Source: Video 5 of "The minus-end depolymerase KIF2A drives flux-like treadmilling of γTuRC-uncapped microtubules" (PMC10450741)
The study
The authors use purified proteins and TIRF microscopy, without cells, to test how KIF2A, a kinesin-13 found at spindle poles, and the microtubule nucleator γTuRC (γ-tubulin ring complex) together affect microtubule ends.

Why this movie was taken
It belongs to the nucleation assays with KIF2A. Human γTuRC tagged with biotin and mBFP is fixed to a passivated glass surface; 12.5 µM pig brain tubulin and 20 nM human mScarlet-KIF2A are then added at 33°C. Magenta is fluorescent tubulin (microtubules), cyan is mScarlet-KIF2A, and yellow is γTuRC. The yellow image is an average over time used as a static background, so it cannot show γTuRC arriving or leaving. Single panel. The white arrowhead marks the minus end of the microtubule of interest; other microtubules may also be in view. The printed clock (min:s) runs from 00:00 to 20:00 over 241 frames, about 5 s apart. Scale bar 5 µm.

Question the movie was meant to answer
When KIF2A is present, what happens over time to each end of a microtubule nucleated by surface-bound γTuRC, and where is KIF2A on it?

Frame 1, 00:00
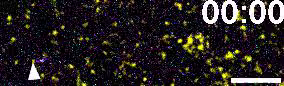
Γ-Tubulin ring complexes held on the glass are templates for microtubules: each presents a ring of γ-tubulins on which αβ-tubulin assembles, so the minus end begins capped by the complex while the plus end grows freely outward. Added to this is KIF2A, a kinesin-13 that does not walk but uses ATP to bend terminal tubulins and pull them off. From work on other kinesin-13s, it could in principle shorten either end. The experiment asks whether a γTuRC cap shields the minus end, whether KIF2A can get at it, and what the plus end does meanwhile; in spindles, minus-end loss of this kind is thought to feed poleward flux.

At the start, many γTuRCs dot the surface, but only one obvious microtubule is present, so most complexes are idle, as expected for an inefficient nucleator. That microtubule is a stub of about 1 to 1.5 µm, extending from beside a γTuRC at the marked minus end, so it was probably nucleated shortly before. KIF2A signal overlaps tubulin along part of the stub, which suggests the motor is already bound, although at this length and noise I can't assign it to one end. The γTuRC image is a time average, so it shows position, not current attachment.

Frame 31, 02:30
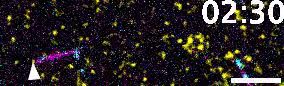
The plus end is growing steadily while the γTuRC-side minus end holds. Over 2.5 min the marked microtubule lengthens from about 1.3 to 4.6 µm, all outward, at a nearly constant 1.4 to 1.5 µm/min. Tubulin still begins beside the γTuRC, so no minus-end loss is resolvable; the cap is probably still in place, though the static γTuRC image can't prove it.

KIF2A covers much of the short polymer at 00:25, then is mostly concentrated at the growing plus end, with fainter, variable signal along the lattice and near the minus end. Binding there evidently isn't enough to stop growth: at 12.5 µM tubulin, addition probably outpaces any removal by 20 nM motor.

A second microtubule enters from the edge from about 01:20 with KIF2A enriched at its tip, which advances at a similar rate. That suggests a growing plus end, though its origin is out of view. By 02:30 another KIF2A-bearing filament reaches the marked tip from the side, so part of the KIF2A signal there at that moment belongs to it.

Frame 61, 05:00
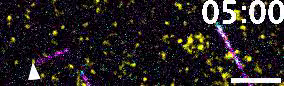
The marked plus end goes through a catastrophe and a rescue, while the γTuRC-side minus end stays put. The microtubule lengthens from about 4.6 to 7.5 µm by 04:10, then is only about 3 µm by 04:30, a loss of at least 10 µm/min. It regrows to about 3.7 µm by 05:00. Loss of the stabilising GTP-tubulin cap probably caused the collapse. Regrowing 3 µm from γTuRC within 20 s would be far too fast, so the remaining lattice was probably rescued.

KIF2A stays on the growing tip right up to 04:10, is missing from the shrinking end and is barely detectable during early regrowth. So the motor doesn't ride this collapsing end. KIF2A could have promoted catastrophe, but microtubules also do this unaided, and it had sat on the same tip through minutes of growth. The other KIF2A-tipped microtubule grows about 4 µm without a visible collapse.

A KIF2A-bearing filament crosses the marked lattice from 02:30 and withdraws by 04:10, so KIF2A at the crossing point can't be assigned to either microtubule.

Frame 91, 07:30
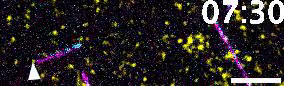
The plus ends keep switching between growth and shortening while the γTuRC-side minus end holds. The marked microtubule grows from about 3.6 to 5.3 µm by 06:35, loses about 2 µm within 10 s, then regrows from 06:45 to about 4.9 µm by 07:30. This is a second, smaller catastrophe and rescue. All resolvable length change is at the plus end, consistent with a minus end still shielded by γTuRC.

KIF2A is back on this tip by 05:05 and stays through growth, is absent from the shortened end at 06:40 and concentrated there again from 06:50. As in the first collapse, the motor marks the growing end rather than the shrinking one. No EB proteins, which recruit kinesin-13s to plus ends in cells, are listed here, so KIF2A probably binds the end by itself. Its presence during growth shows that accumulation alone doesn't trigger immediate disassembly.

The other long microtubule loses at least 2 µm by 05:50, then regrows at about 1.8 µm/min with KIF2A near its tip, supporting its plus-end identity.

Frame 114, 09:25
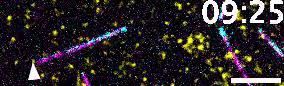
The marked plus end has entered its longest growth phase so far, while the minus end still begins beside its γTuRC. The microtubule doubles from about 4.8 to 9.6 µm, a near-steady 2.5 µm/min, with no collapse. KIF2A begins concentrated at the distal end, then leaves a patch behind that end, and finally occupies much of the outer lattice plus the tip. That probably reflects weak lattice binding as well as end binding, and it doesn't stop tubulin addition. The γTuRC-proximal stretch carries less KIF2A, and I see no loss there.

The other long microtubule loses at least 4 µm by 08:30, then regrows about 2.5 µm by 09:25 with KIF2A concentrated at its tip at times, so neighbours switch state independently in the same solution.

A third microtubule appears beside another γTuRC from about 08:10 as a short KIF2A-bearing stub and elongates to at least 3.5 µm. Its position suggests new γTuRC nucleation despite KIF2A, though a microtubule landing there is possible.

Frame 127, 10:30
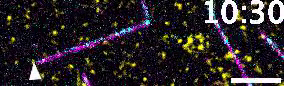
The marked plus end is still growing and the minus end still begins beside its γTuRC. The microtubule lengthens from about 9.6 to 11.9 µm, close to 2.2 µm/min, with no collapse. All the resolvable gain is at the plus end.

KIF2A fills much of the outer half at 09:35, leaves the last micron or so mostly tubulin at 10:00, and is strong there again at 10:10, while growth continues. Tip occupancy therefore doesn't track addition closely, which fits loose, reversible binding, although the tip's height in the TIRF field may add to the flicker. The γTuRC-proximal stretch stays poor in KIF2A, except that a compact KIF2A spot flashes at the minus end for one frame at 10:25. The authors' marker shifts inward by about 0.1 µm in that same frame, too little to call loss.

A KIF2A-rich filament end enters from the edge by about 10:00 and meets the marked tip at 10:30. It changes angle and moves over 1 µm in the last 10 s, so it is probably swinging as well as growing. KIF2A at the junction can't be assigned to either filament. Another filament end meets the tip of the other long microtubule from about 09:40, leaving a kinked junction where two separate microtubules overlap.

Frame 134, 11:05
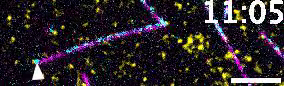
The marked plus end is still elongating with no collapse, from about 11.9 to 13.5 µm, near 2.7 µm/min. The neighbouring filament's end stays with the advancing tip throughout, pivoting outward and lengthening in view, while the marked lattice bows slightly. The ends may be physically engaged, perhaps bridged by KIF2A, but two flexible filaments meeting by chance could look similar. KIF2A is strongest around the junction at 10:55 to 11:00, then weakens without interrupting growth; its signal there still can't be divided between the two ends.

The minus end deserves a closer look. At 11:05 a compact KIF2A spot sits where tubulin meets γTuRC, while the adjacent 2 µm or so remains comparatively poor in KIF2A. The authors' marker shifts inward by about 0.3 µm over the interval, but any retreat of tubulin is at the limit of resolution. KIF2A may be gaining access to this end, although one frame cannot show sustained binding or loss of the cap.

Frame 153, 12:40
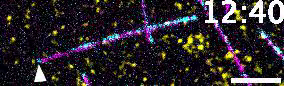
KIF2A now appears repeatedly at the minus end, strengthening the case that the motor has gained access there. A small KIF2A spot recurs where tubulin begins, although it flickers, and by 12:40 a narrow gap separates that spot from the γTuRC it overlapped at 11:05. The shift is only about 0.2 µm, most of it before 11:30. Bright and dark tubulin patches farther along the lattice have kept their positions since about 10:00, so the end is losing tubulin rather than the whole polymer sliding. With γTuRC shown as a static average, I can't tell whether the complex has detached.

The plus end keeps growing from about 13.5 to 16.5 µm, near 1.9 µm/min, even with KIF2A dense over the last 3 µm at 12:40. So the same motor tolerates strong net growth at one end while probably eroding the other.

The neighbouring filament parts from the marked tip at 11:25, losing about 3 µm of visible length within 5 s. It then grows steadily back, at about 2.5 µm/min, and crosses the marked lattice with KIF2A at its end. Regrowth from a short stub fits catastrophe and rescue, though swinging out of the TIRF field may have contributed. Any engagement was therefore transient.

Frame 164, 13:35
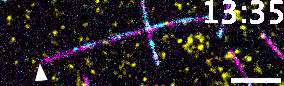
Slow minus-end loss is now clearer: the start of tubulin and the authors' marker retreat another 0.2 µm or so, about 0.5 µm of tubulin since 11:05, leaving a wider gap from the γTuRC position. A KIF2A spot marks this end at 12:45 to 12:50, 13:05, 13:15 to 13:20 and 13:30 but is faint or absent between, suggesting brief, repeated visits. Tubulin patches along the lattice have not moved with the end, which argues against sliding of a released polymer.

The plus end still advances, from 16.5 to at least 17.3 µm, before the clock hides it. The crossing filament grows about 2.3 µm with KIF2A at its tip.

Beyond the marked tip, two overlapping microtubules come apart. The one that entered from the edge early in the movie goes through another plus-end catastrophe after 13:25, its end receding nearly 2 µm within 10 s to tubulin with little KIF2A. The other, whose KIF2A-bearing tip had met it at the kink, stays put. Loss of the GTP cap fits that speed; whether KIF2A contributed is unclear.

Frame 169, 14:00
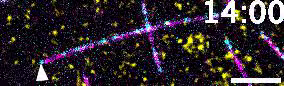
KIF2A dwells longer at the minus end: a compact spot sits where tubulin begins in all four frames from 13:45 to 14:00, a visit of at least 15 s, which is too short to call lasting occupancy. The marker shifts inward by only another 0.2 µm or less, mostly early. Such small loss fits slow removal of terminal tubulins by a motor that comes and goes; the tubulin patches farther along the lattice barely move, so drift of a released polymer is not needed to explain it.

The plus end still grows. KIF2A-bearing polymer now shows beyond its last visible position, giving at least 18 µm, though the clock hides the tip. The crossing filament adds about 0.8 µm.

The two filament ends beyond the marked tip change places in behaviour. The lower one stops receding and regrows over 1 µm with KIF2A at its tip, a likely rescued plus end. The upper holds until 13:50, then loses over 1 µm of visible length within 5 s, probably by catastrophe, although it could have swung out of the TIRF field.

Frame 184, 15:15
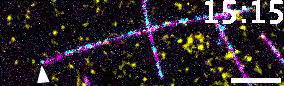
Minus-end loss continues very slowly while the plus end keeps growing. The start of tubulin and the marker move inward by only about 0.1 µm. KIF2A is clear at the minus end at 14:25 and 15:15 but faint at 14:10 and 14:40, so its binding still turns over. The adjacent micron or two is mostly poor in KIF2A. By contrast, another microtubule's end stays at its γTuRC, as a capped minus end should.

Collinear KIF2A-bearing polymer now emerges past the clock, putting the marked length near 21 to 22 µm, consistent with about 2.5 µm/min growth.

The crossing filament leaves view by 14:25, but by 15:15 its KIF2A-bearing end is back, at least 0.8 µm shorter, probably after catastrophe.

Beyond the marked microtubule, the upper filament's KIF2A-rich end comes back into view below the clock at 14:25 and advances about 0.8 µm in 20 s, near 2.4 µm/min, while the rescued lower plus end lies opposite it. The gap of about 1 µm between them closes by 14:35 to 14:40. This is the pace of plus-end growth, so the upper filament's disappearance before 14:00 was probably a catastrophe followed by rescue out of view. By 15:15 its tip is passing across the lower microtubule.

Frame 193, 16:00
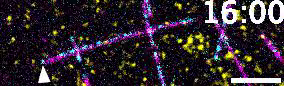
The marked plus end finally goes through catastrophe, ending nearly nine minutes of growth, while the minus end barely changes. Polymer still extends past the clock at 15:40, has gone from there by 15:50 and ends near 16 µm at 16:00, a loss of at least 5 µm at roughly 15 to 20 µm/min. Stepwise retreat from the tip fits protofilaments peeling after GTP-cap loss better than a swing out of the TIRF field. KIF2A lies near the shrinking end, but had long been there during growth, so a causal role is unproven. At the minus end, its signal still flickers, with no further retreat clearly resolvable.

Other KIF2A-bearing ends keep growing. A short segment appears beside the marked lattice at 15:20, then extends across it at about 2 µm/min. It lines up with a tubulin stub beside a γTuRC, so may be that microtubule's distal part. The neighbouring γTuRC-anchored end still holds, despite brief KIF2A signal around 15:30 to 15:40.

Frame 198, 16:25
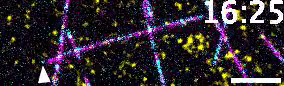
The marked plus end has been rescued: the collapse stopped with most of the lattice intact, and tubulin addition resumed. The tip holds near 16 µm at 16:00 to 16:05, then gains about 1 µm by 16:25, roughly its earlier growth rate. KIF2A is sparse near the tip at 16:10 to 16:15 and stronger there at 16:20 to 16:25, so its return accompanies growth, not renewed shortening. What stops a collapse isn't visible here; remaining patches of GTP-tubulin are one proposed cause.

At the minus end, KIF2A is clear at 16:10 but faint at 16:15 to 16:20. Well-labelled tubulin begins perhaps 0.15 µm farther in from 16:15, but the marker hasn't moved, so I wouldn't count this as loss.

A microtubule more than 8 µm long crosses near that end between 16:15 and 16:20, much too fast for growth, so it probably swung or settled into the TIRF field. KIF2A signal there can now belong to either lattice. The short crossing segment extends about 0.5 µm at its KIF2A-bearing distal end.

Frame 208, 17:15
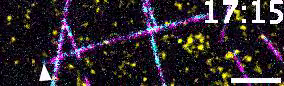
KIF2A keeps visiting the marked minus end, with a spot clear at 16:35 to 16:40, 16:50 and 17:00 to 17:05 and faint between. The marker shifts inward by only 0.1 to 0.2 µm, continuing the slow loss. At a neighbouring γTuRC-anchored end, a bright KIF2A spot appears beside the complex at 17:00 and is gone by 17:05, with no retreat. Brief contact therefore isn't enough for measurable loss. The marked plus end disappears behind the clock, so its growth can't be measured.

Beyond it, the upper filament's KIF2A-bearing end grows about 0.5 µm to 16:40 and then stalls until 17:00, before retreating over 2 µm by 17:15, leaving tubulin with little KIF2A. A stall ending in catastrophe fits, but doesn't show that KIF2A caused it. The long microtubule it overlaps, the one that entered from the edge early on, also loses over 3 µm between 17:05 and 17:15. Its plus end has collapsed to about this point, beside the same γTuRC cluster, several times before, so another catastrophe is likelier than swinging away.

The short crossing segment extends almost 1 µm, then meets another microtubule, which hides its tip.

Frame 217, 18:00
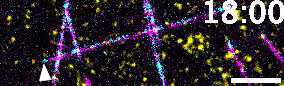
The long microtubule that collapsed back to a γTuRC cluster by 17:15 now regrows. Its end advances about 2 µm by 18:00, near 2.5 µm/min, with KIF2A concentrated at the tip from 17:45. This fits a plus end rescued after catastrophe. Since this polymer continues past the γTuRCs to the edge where it first came in, those complexes are simply near the rescue point and need not cap anything. The KIF2A-poor upper filament beyond it keeps shrinking and is out of sight by 17:30.

On the marked microtubule, KIF2A-bearing polymer shows between the clock digits by 17:40 and slightly farther out by 18:00, at roughly 19 µm, so the rescued plus end probably kept growing. KIF2A at its minus end flickers, then forms a clear spot at 17:55 to 18:00, but the marker doesn't move lastingly and no retreat is resolvable. The motor's visits still outnumber any measurable loss. The neighbouring γTuRC-anchored end also holds, despite brief KIF2A signal beside it around 17:30, consistent with a protected end.

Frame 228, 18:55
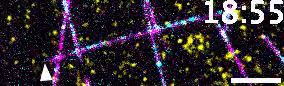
The rescued long microtubule keeps elongating at its KIF2A-bearing plus end. It gains at least 1.8 µm by about 18:35, near 3 µm/min, before the clock hides its tip close to the marked lattice. KIF2A is concentrated at the tip until 18:20. At 18:30 the brightest patch lies about 1 µm behind the tip and growth continues, again fitting reversible binding that doesn't block tubulin addition.

At the marked minus end, KIF2A is clear at 18:00 and 18:35, moderate at 18:15 and 18:25, and weak or absent in most other frames. The marker holds until 18:45, then moves inward about 0.15 µm by 18:55, where the terminal tubulin is also dim. That continues the slow loss, but one noisy frame can't fix its size. The neighbouring γTuRC-anchored end still holds.

The marked polymer still reaches the clock, so the plus end hasn't collapsed back into view, but its growth can't be measured.

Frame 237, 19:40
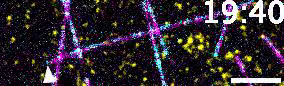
Loss at the marked minus end has become faster and easier to see. The authors' marker and the start of tubulin move inward by about 0.25 to 0.3 µm in 45 s, a little farther than in most recent intervals. KIF2A is clear at this end at 19:00, 19:10 and 19:30 and weaker between, so repeated visits accompany retreat. Tubulin patches farther along the lattice stay nearly in place, which fits slow removal of terminal tubulins rather than movement of a released polymer. The neighbouring γTuRC-anchored end still holds.

Meanwhile the plus end has probably kept growing: collinear KIF2A-bearing polymer shows past the clock, putting the length near 21 µm.

The rescued long microtubule loses over 3 µm between 19:30 and 19:40, most of it within 5 s, back to the same γTuRC cluster. This is another plus-end catastrophe, at roughly 20 µm/min or more. Beside it, the upper filament's KIF2A-tipped end is back, separates from it and advances just over 1 µm from 19:10, near 2.5 µm/min, so growth and collapse coexist in one solution.

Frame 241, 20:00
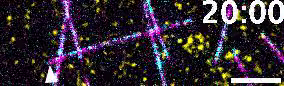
The marked microtubule finishes with its two ends shortening in very different ways. The plus end goes through another catastrophe: collinear polymer beyond the clock disappears, and the tip comes back into view by 19:55, reaching about 14.7 µm from the minus end at 20:00. That is a loss of roughly 6 µm in 20 s, as expected after GTP-cap loss. KIF2A is sparse at the retreating tip at 19:55 and clearer at 20:00, so I can't say it triggered the collapse.

At the minus end, a KIF2A spot is clear at 19:50 to 19:55, weaker just before, and faint by 20:00, while the marker moves inward about another 0.2 µm. Added to earlier steps, the marker has moved about 1.3 µm since 11:05 and 1.7 µm in all, consistently inward. Over the same time the tubulin patches along the lattice shifted by no more than about 0.3 µm, so most of the retreat is tubulin loss and not sliding. That favours slow KIF2A-driven removal, although release from γTuRC was never directly visible. The neighbouring γTuRC-anchored end still holds, consistent with the cap protecting it. Elsewhere, another KIF2A-bearing end extends about 0.7 µm.

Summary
ΓTuRC fixed to glass templates microtubules and initially holds the minus end, while the plus end exchanges tubulin freely. KIF2A binds ends and lattice and can remove terminal tubulins. The marked microtubule began as a stub of 1 to 1.5 µm at 00:00 and grew at its plus end at roughly 1.4 to 2.7 µm/min. Catastrophes followed by rescues came at 04:10 to 04:30 and, smaller, at 06:35 to 06:45. It then grew for nearly nine minutes, collapsed by at least 5 µm at 15:40 to 16:00, was rescued, and was collapsing again at the end.

The minus end stayed beside γTuRC for about 10 min. From about 10:25 it crept inward, with KIF2A recurring there. By 20:00 the marker had moved about 1.7 µm and the tubulin start at least 1.3 µm, on average nearly 0.2 µm/min: about 0.5 µm/min for the first minute, near 0.1 for the next seven, then about 0.4 in the last minute or so. A neighbouring γTuRC-anchored end held.

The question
The movie answers most of this. With KIF2A present, the plus end mostly grows, with fast collapses and rescues; compare 09:25, 14:00 and 20:00. The minus end first holds at γTuRC (00:00, 09:25), then retreats slowly and without visible regrowth (14:00, 17:15, 20:00). Tubulin patches along the lattice shift by no more than about 0.3 µm meanwhile, so most of the retreat is loss of tubulin, not sliding. KIF2A is often concentrated at the growing plus end and along variable stretches of lattice, was missing from that end in the two early collapses, and flickers at the retreating minus end (clear at 14:00, faint at 20:00).

This fits slow minus-end removal by KIF2A after loss of γTuRC protection. In companion movies of the study, γTuRC-nucleated minus ends held without KIF2A, plus ends still underwent catastrophe without it, and on stabilised seeds without γTuRC, 20 nM KIF2A sat at the minus end and shortened that end. At 20 nM some γTuRC-nucleated minus ends also held to 20 min, so loss of protection is not universal. The static γTuRC image cannot show release, and one microtubule cannot prove what caused it.

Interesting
1. The minus end held for about 10 min before retreating. γTuRC release, or KIF2A prying the end free, may be rate-limiting. The delay is clear, its cause a guess: a KIF2A spot flashed at this end at 10:25, together with the first step inward. Live γTuRC imaging across KIF2A concentrations, including an ATPase mutant, could order release, KIF2A arrival and loss.

2. At 09:25 KIF2A coats the newer, outer lattice while the older stretch near γTuRC is poor in it; by 14:00 binding is patchier. Lattice age or nucleotide state might affect binding. I am moderately sure of the pattern, not the explanation, since TIRF height could contribute. Uniform GDP and GTP-analogue lattices and single-molecule dwell times would test it.

3. Growing plus ends tolerate concentrated KIF2A, yet the minus end shortens with only intermittent signal. Faster tubulin addition may mask removal at plus ends, or KIF2A may act more effectively at minus ends. The contrast is fairly clear. Varying tubulin concentration and comparing uncapped ends with and without KIF2A would separate these.

